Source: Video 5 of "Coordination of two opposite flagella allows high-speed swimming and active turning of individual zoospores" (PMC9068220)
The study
The authors combine microscopy and modelling to ask how single zoospores of the plant pathogen Phytophthora parasitica swim, and what each of their two flagella does. The cell body is ellipsoidal, about 9 by 5 µm. The anterior flagellum carries hair-like mastigonemes; the posterior one is smooth and longer. Both attach in a groove along the body and point in opposite directions.

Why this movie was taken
It is part of the close-up, high-speed recordings made so that flagella and cell body can be followed together over a short time. One unstained zoospore (isolate 310, no treatment) swims in an open water film about 100 µm thick on a glass slide, without a coverslip. Single panel, transmitted brightfield, 40× objective, no fluorescent marker. Recorded at 2000 frames per second; the printed clock runs from 0.0 to 720.5 ms, and the file has about 362 distinct images, so roughly 2 ms apart. Scale bar 20 µm. The flagella are not labelled in the frames.

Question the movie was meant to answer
How do the cell body and each of the two flagella move during the recording, and how do the zoospore's speed, orientation and direction of travel behave?

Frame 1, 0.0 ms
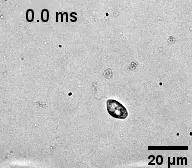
A Phytophthora zoospore is a wall-less swimming cell that lives on stored reserves and must find a host before it encysts. Dynein motors bend the microtubule axoneme inside each of its two flagella. In related heterokonts, stiff mastigonemes reverse the thrust of the flagellar wave, so a front flagellum beating from base to tip pulls the body forward instead of pushing it back. The smooth posterior flagellum could add push, steer or do both. At this scale viscosity overwhelms inertia, so the cell moves only while its flagella do work, and any imbalance between them turns the body at once. The recording tests how the two divide these tasks.

Here one zoospore lies intact and in focus, its long axis oblique in the imaging plane. The bright patches inside it are probably vesicles or a vacuole. A faint, curved thread lies just off one end of the body and may be a flagellum, but I cannot tell which one, and no second flagellum can be traced with confidence; such thin filaments give little brightfield contrast, so this does not mean one is missing. A single frame cannot show beating, speed or heading. The small dark particles nearby will serve as references for the cell's displacement.

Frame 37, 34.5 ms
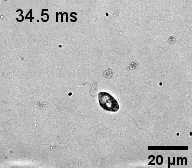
The zoospore is swimming steadily, with its front flagellum beating ahead of it. The body advances about 5.5 µm past the stationary particles in 34.5 ms, roughly 160 µm/s, moving nearly along its long axis toward the end bearing the thin thread. Since that thread leads, it is very likely the anterior, mastigoneme-bearing flagellum, which settles the identity left open earlier. It keeps changing its curves and reach, so it is actively bending. A beating filament in front of an advancing body fits thrust reversal by mastigonemes, though the hairs themselves are not visible here, and push from behind is not excluded.

The body rocks by a few degrees without a lasting turn, probably because each bend exerts a sideways reaction that the opposite bend cancels. Behind the cell, a faint line may be the posterior flagellum, but it is too indistinct to judge whether it beats or trails.

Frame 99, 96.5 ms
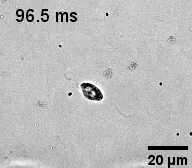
The zoospore keeps cruising straight, with both flagella beating, each at its own pace. It covers about 10 µm in 62 ms, still roughly 160 µm/s and on nearly the same course, so the net force from the two flagella must stay nearly constant when averaged over many beats. The body rocks by a few degrees 75 to 80 times a second, the same rate at which the anterior flagellum repeats its shapes, so this rocking is probably the reaction to anterior strokes.

The faint line behind the cell is now clearly the posterior flagellum, extending about 17 µm from the rear. Its curvature reverses and returns about every 5 ms, close to 200 beats per second. That is far faster than the main rocking, so it beats on its own rather than dragging. Its bends are long and shallow (wavelength about 15 µm) and travel from base to tip, which should push the cell forward. The anterior flagellum forms tighter bends (about 10 µm), perhaps because of mastigoneme drag, and they too run outward, away from the body. Such a wave on a smooth filament would push the cell backward, so its advance fits the thrust reversal by mastigonemes known from other work (PMC7718214). Each flagellum's share of the thrust cannot be read here.

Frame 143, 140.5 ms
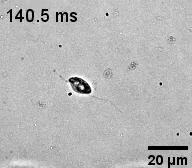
The zoospore holds its cruise, which indicates that both flagella keep delivering a balanced drive. It gains about 6.7 µm in 44 ms, roughly 150 µm/s and close to the earlier speed, on almost the same course with its long axis changing by only a few degrees.

The posterior flagellum now traces continuously from the rear for about 17 µm and bows alternately to opposite sides, with similar shapes recurring every 5 to 6 ms (about 185 beats per second). Its bends still run from base to tip, so it should keep adding push.

The anterior flagellum changes from open curves to a nearly straight line carrying dark spots a few µm apart. These spots are probably stretches seen partly end-on, so its bends likely leave the image plane. Over the same interval the body narrows by several percent and its outline becomes lopsided, while its length stays the same. The cell is therefore probably rolling slowly about its long axis, which would tilt the anterior beat plane toward edge-on; a truly three-dimensional beat could contribute too.

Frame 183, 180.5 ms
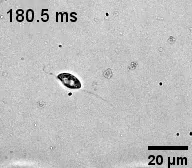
The zoospore keeps cruising at about 145 µm/s, gaining nearly 6 µm in 40 ms on almost the same course, so drive and drag stay balanced. It passes within a few micrometres of a dark particle without visibly swerving or slowing. The particle does not move either, so it is probably stuck to the glass or lies at another depth.

The anterior flagellum looks like a nearly straight, spotted line for much of the interval, then opens into a hook near its tip, briefly at 166.5 ms and again now. The spots lie about 4 µm apart, which probably reflects repeating bends seen nearly edge-on. The return of the hook favours a beat that is not confined to one fixed plane.

The front flank of the body becomes slightly concave and the internal bright patches change shape, so the cell may be rolling slowly, perhaps bringing its groove into profile. The posterior flagellum still changes curvature, but its bends are mostly shallower than at 140.5 ms. Speed barely changes, although a tilted beat could also look shallower.

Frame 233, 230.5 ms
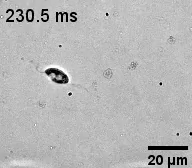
The zoospore keeps swimming straight on both active flagella, though a little less fast. It gains about 6.7 µm in 50 ms, roughly 130 to 135 µm/s against 160 early on, without a sudden drop. This modest decline could mean slightly weaker net thrust or some travel out of the image plane. Its course is nearly unchanged and its body turns by only a few degrees, so steering forces still cancel over each beat.

The anterior flagellum repeatedly passes between a hook and a more extended, spotted shape. It returns to the same shape about every 14 ms, a regular beat near 70 per second, and the body rocks at that rate. This is slightly slower than the 75 to 80 early in the cruise, in keeping with the lower speed. Now it makes a wide bend close to the body.

The posterior flagellum goes from long, shallow curves to more marked bends, so its flattening at 180.5 ms was no lasting change. It still beats more than twice as fast as its partner, about 170 times a second. Part of its outer length loses contrast at 230.5 ms, but a fragment remains visible farther out, so it has not shortened. The bright patches lie nearer the concave flank, consistent with a slow roll.

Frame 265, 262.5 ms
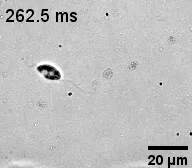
The zoospore keeps cruising, and the slight slowing has levelled off: it gains about 4.3 µm in 32 ms, roughly 135 µm/s, moving nearly along its long axis. Its orientation changes by no more than a few degrees, so the two flagella still deliver a balanced mean drive.

The anterior flagellum forms a wide bend beside the body at 246.5 to 248.5 ms and again from 260.5 ms, with tighter or spotted shapes between. This is one beat of about 14 ms, with no hidden cycles in between, and its bends run outward from the body. The outermost dark spot ahead of the cell stays put as the body advances, so it is a particle; the flagellum's own spots move forward with the cell.

The posterior flagellum is traceable for about 17 µm, now in a shallow S. It alternates between a nearly straight line and an arch within 2 to 4 ms and repeats about every 6 ms, with bends moving toward its tip. The internal patches stay near the concave flank, giving no clear further roll.

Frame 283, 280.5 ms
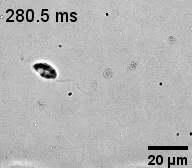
The zoospore keeps swimming on the same heading, perhaps still losing a little speed. It gains about 2.2 µm in 18 ms, roughly 120 µm/s, though the difference from 135 is close to measurement error over so short a step. Its long axis barely changes, so there is no sign yet of one flagellum gaining control of steering.

The posterior flagellum beats with growing amplitude: where it leaves the rear, its direction changes within 2 to 4 ms while the body hardly rotates, and the same arch returns about every 6 ms. Its bends move away from the body, as in a base-to-tip wave that pushes the cell forward. It remains faintly traceable for about 15 to 17 µm, so its outer part has only lost contrast.

The anterior flagellum forms a hook at 274.5 ms, then faint, tight loops close to the front up to 280.5 ms. It is therefore still beating, with its reach ahead of the cell now short in this view.

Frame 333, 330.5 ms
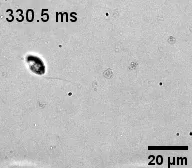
The zoospore now begins to turn as its posterior flagellum stops beating: the balance of torques that kept it straight breaks. Its long axis swings about 20° overall, nearly all of it in the last 8 ms, more than its earlier rocking. It gains about 5.5 µm in 50 ms, roughly 110 µm/s, and slows sharply at the very end. Whether this turn will persist is not yet clear.

The posterior flagellum forms strong bends that return about every 6 ms and run toward its tip until 326.5 ms, then appears as one long, shallow curve still lying close to the old track while the body rotates. The loss of its beat and the start of the swing fall within a few ms of each other, so the two are probably linked. It shows no large sideways sweep that would make it an obvious rudder, so the anterior flagellum is the more likely source of torque, perhaps through an altered beat. That flagellum is a curved thread ahead of the front at 320.5 ms, then too faint to confirm this.

The front end has also come within about 2 µm of the stationary particle, so contact is possible. The body looks slightly shorter, suggesting some tilt too.

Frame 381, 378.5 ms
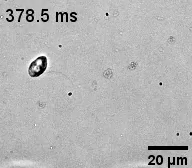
The zoospore has stopped cruising and is turning almost on the spot, so the turn begun at 330.5 ms does persist. Its centre ends only about 1 µm from where it was 48 ms earlier, while its front swings about 85° by 370.5 ms. The rotation comes in separate pushes: about 35° to 340.5 ms, a near pause of 10 ms, then about 45° between 350 and 370 ms, followed by a recoil of 10°. With negligible inertia, each push and recoil must be a stroke acting at that moment. Strokes about 25 ms apart are slower and far stronger in torque than the 14 ms rocking of the cruise.

The posterior flagellum holds one smooth, gradually deepening arc and stays near the old track, with no reversing bends in any view 2 ms apart. It has very probably stopped beating, so its push is lost. It now emerges beside the flank, as expected for attachment in the groove.

A hook near the front, on the flank at the outside of the turn, appears from 356.5 to about 370 ms, during the second push. It is probably the anterior flagellum sweeping like an oar, the likelier torque source, though its full stroke is unresolved. Other Phytophthora zoospores also lose speed when their flagella fall out of step and they tumble (PMC11554144). The stationary particle could have triggered the turn, but contact was not seen.

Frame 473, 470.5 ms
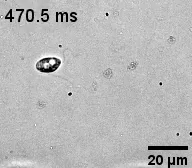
The zoospore completes its turn in steps and begins to advance on a new heading, driven by the anterior flagellum apparently alone. The body swings another 40 to 45°: about 28° in the first 16 ms, a recoil of about 10° by 405 ms, nearly 20° more by 416.5 ms, then smaller swings around a slowly drifting axis. The push-and-recoil cycle shortens from about 25 ms to about 15 ms by 450 ms, so the slow turning strokes give way to the ordinary beat. The front now points nearly back along the old route. From 410.5 ms the body gains about 4 µm in 60 ms, close to 70 µm/s, less than half its cruising speed.

The anterior flagellum shows what changes. From 384.5 to about 396 ms it curls on the flank at the outside of the turn during a push, is hidden near the front around 402 ms as the body recoils, and arches over the front again from 408.5 ms. This oar-like sequence strongly supports it as the torque source. By 430 to 450 ms it carries waves ahead of the body again, about 65 per second.

The posterior flagellum keeps a shallow curve in nearly the same place, with no repeated reversing bends, so it is very probably still quiescent. It now reaches forward alongside the new path, so push from behind is an unlikely explanation for this advance. Anterior pull would suffice, and losing posterior thrust could explain the low speed.

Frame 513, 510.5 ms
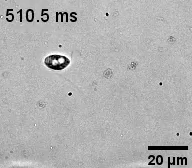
The zoospore picks up speed on its new heading, with the anterior flagellum working alone. It gains about 4.5 µm in 40 ms, roughly 110 µm/s against 70 before, while its long axis drifts through about 10 to 12° as it rocks a few degrees with each beat. Its internal patches keep their arrangement, so there is little roll.

The anterior flagellum now shows a full wave, reaching about 8 µm ahead of the body, in the image plane. Each bend forms next to the body, alternately to one side and the other, and moves outward to the tip; the same shape returns every 13 to 14 ms, a beat near 75 per second that the body's rocking matches. The wave therefore travels in the same direction as the cell. A smooth flagellum beating this way would drive the cell backward, so its advance with an inactive partner is good evidence that thrust is reversed, as the mastigonemes are known to do (PMC7718214). The slow drift of the axis may mean that its two half-strokes do not quite cancel.

The posterior flagellum keeps its gentle curve; its outer part hardly moves as the body advances past it. It is very probably still inactive, so anterior pull alone seems able to restore much of the cruising speed.

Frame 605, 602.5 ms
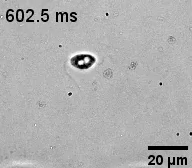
The zoospore regains its cruising speed on the new heading, apparently still drawn mainly by the anterior flagellum. It advances about 13 µm in 92 ms, averaging 140 µm/s and rising from roughly 110 to about 160 µm/s or slightly more over the last 32 ms. The earlier axis drift does not build into another turn: the body mostly rocks within about 10°. The anterior flagellum keeps making outward-running waves ahead of it, fainter after about 570 ms but still seen near 595 ms. Its beat, and the rocking with it, quickens slightly from about 75 to 80 per second, so a faster beat may account for part of the gain.

The posterior flagellum leaves its outer end almost where it was, near the stationary particle, while the advancing body carries its base away. From 586.5 ms its inner part bows out behind the rear instead of running along the flank. The moving base could swing a passive filament into this shape, but a bend starting at the base would look similar and could mark resumed beating. No reversing bends are visible yet, so whether it contributes to the final speed gain remains open.

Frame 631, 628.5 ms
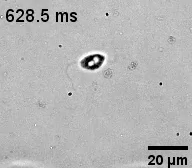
The zoospore is back at full speed on its new course, and its posterior flagellum may be starting to bend actively again. The body gains about 4.8 µm in 26 ms, roughly 185 to 190 µm/s, slightly above its first cruise. Its long axis rocks by about 10° with each beat, then swings about 15° in the last 4 ms; whether that outlasts one beat cannot yet be told.

The posterior flagellum still curves behind the rear, but its bend stays nearly where it was while the body moves ahead, so the bend now lies farther from the base. Its shape changes only slowly until 624.5 ms. By 628.5 ms this bend is tighter, and the outer part has swung from an oblique line into a weak reverse curve. A wave travelling from base to tip would look like this and would add push; a limp filament drawn around its own curve could look similar. No repeated reversals are visible yet.

The anterior flagellum is faint but shows short curves ahead of the body through much of the interval, and the body keeps rocking about every 14 ms. It therefore still beats and probably supplies most of the pull.

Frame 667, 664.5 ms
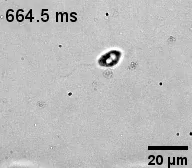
The posterior flagellum is beating again, and the zoospore now swims faster than on its first cruise. The cell gains about 8.7 µm in 36 ms, roughly 240 µm/s against 160 early on, fastest in the first part of the interval. The hook at the rear opens within 6 ms and is nearly straight by 640.5 ms. The flagellum then repeats one sequence: an arch with its outer part angled back appears at 642.5, 648.5, 654.5 and 660.5 ms, with straighter or opposite shapes between, while the flagellum swings in line behind the body. A cycle of 5 to 6 ms, more than twice as fast as the body's rocking, cannot come from passive drag. It is essentially the rate of the first cruise, and the bends again run from base to tip.

This restored push from behind probably supplies the extra speed, although more anterior pull or more travel within the image plane remains possible.

The restart also coincides with a modest change of course. The mean axis settles about 20° away from its direction before 625 ms, and the path then bends the same way, so the returning flagellum may briefly unbalance the torques. The body rocks by about 10°, returning to similar tilts about 12 ms apart, which fits an anterior beat near 80 per second. The anterior flagellum itself is faint and seen only at intervals.

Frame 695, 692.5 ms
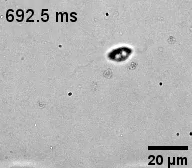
The zoospore swims on with both flagella beating, so its first swimming mode is essentially restored, while its path finishes a gentle curve. It gains about 5.5 µm in 28 ms, close to 195 µm/s, below the 240 of the last interval but still above the first cruise. The peak was therefore not held; a slight change in thrust or in travel out of the image plane could account for that.

The posterior flagellum stays in line behind the body and passes from marked S-bends at 674.5 and 678.5 ms to nearly straight at 682.5 ms, then becomes wavy again. Bends that return after straightening confirm that the active beating continues.

The anterior flagellum is faintly visible ahead of the body for most of the interval, as short hooks and oblique lines that change within 2 to 4 ms, so it has kept beating. The body axis swings back by about 15°, crossing the direction of travel to its other side, which probably ends the curve in the path. The body also looks narrower and its bright patches shift toward one flank, probably through a slow roll.

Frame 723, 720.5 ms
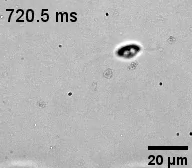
The zoospore ends the recording cruising on its new course, again driven by both flagella. It gains about 4.5 µm in 28 ms, roughly 160 µm/s, so the spurt to 240 has subsided to the original cruising speed. The body rocks by only several degrees, showing that steering torques again cancel. It has narrowed further, so it is probably still rolling.

The posterior flagellum trails in line and keeps changing its small bends, faintly but traceably to 718.5 ms. The anterior flagellum stays visible ahead of the body as a short hook, line or spotted thread that changes from one view to the next, so both flagella are still beating at the end.

Over the whole movie, straight swimming with two beating flagella gives way to a halt and a turn of about 150° while the posterior flagellum lies quiet for roughly 300 ms. The anterior flagellum keeps moving, with slow, oar-like strokes during the turn and outward-running waves before and after it, so it very probably both pulls and steers; the posterior one, whose waves run toward its tip, probably adds push. What triggered the pause remains unresolved.

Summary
A Phytophthora zoospore swims against viscosity alone, so it moves only while dynein bends its flagella, and any torque imbalance turns it at once. From 0 to about 325 ms, both flagella beat and the cell cruises nearly straight, slowing from roughly 160 to 115 µm/s. The anterior flagellum, very likely the mastigoneme-bearing one because it leads, beats 70 to 80 times a second; the posterior one repeats every 5 to 6 ms. Both send waves outward from the body. Between about 326 and 330 ms the posterior flagellum stops beating. The cell nearly halts and turns almost on the spot until about 440 ms, changing heading by roughly 150°. It turns in pushes about 25 ms apart, with small recoils, as the anterior flagellum sweeps beside the front in slower strokes. From about 410 ms ordinary anterior waves return and draw the cell away alone, at 70, then 110, then about 160 µm/s by 602.5 ms. The posterior flagellum beats again from about 626 to 642 ms. Speed then peaks near 240 µm/s, the course bends by some 20 to 30°, and speed settles at about 160 by 720.5 ms.

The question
Largely answered. Body motion is clear: straight cruise with rocking at the anterior beat rate (0 to about 325 ms), near-stop and stepwise turn (to about 440 ms), acceleration on a new heading, and a gentle curve when the posterior flagellum restarts. The posterior sequence of beating, about 300 ms of quiescence and renewed beating is well supported; its waves run base to tip. The anterior flagellum is active in most phases, with outward waves best seen from 470 to 560 ms, and oar-like strokes partly seen from 356 to 410 ms, but it is too faint at the onset of the turn. Because the cell advances in the direction of the anterior wave while the posterior flagellum is quiet, anterior pull by thrust reversal, as known from other work (PMC7718214), is strongly supported. Anterior steering is likely; posterior push is inferred from wave direction and the speed gain.

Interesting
1. The posterior flagellum falls quiet for roughly 300 ms while its partner changes from a fast wave to slow strokes and back, suggesting separate control, perhaps through local calcium. Tumbling through loss of flagellar synchrony is known in Phytophthora (PMC11554144). The quiescence and changed stroke are well supported; the mechanism is a guess. Calcium imaging or chelation with flagellar tracking would test it.

2. The cell slows before turning, and its front comes within about 2 µm of a stationary particle. The slight fall in anterior beat rate, from nearly 80 to about 70 per second, might precede an internally timed stop, or contact might trigger it. Confidence is low: out-of-plane travel could mimic slowing, and contact was not seen. Three-dimensional tracking, with and without particles, would separate these.

3. The cell regains cruising speed before posterior beating is evident, as its anterior beat rises from about 65 to 80 per second, then overshoots once the posterior flagellum restarts. The anterior flagellum may nearly suffice for cruising, with the posterior one adding the rest. Confidence is moderate for anterior recovery, low for the cause of the overshoot, which was not held. Laser removal of the posterior flagellum, plus higher-contrast imaging of anterior frequency and amplitude, would test it.

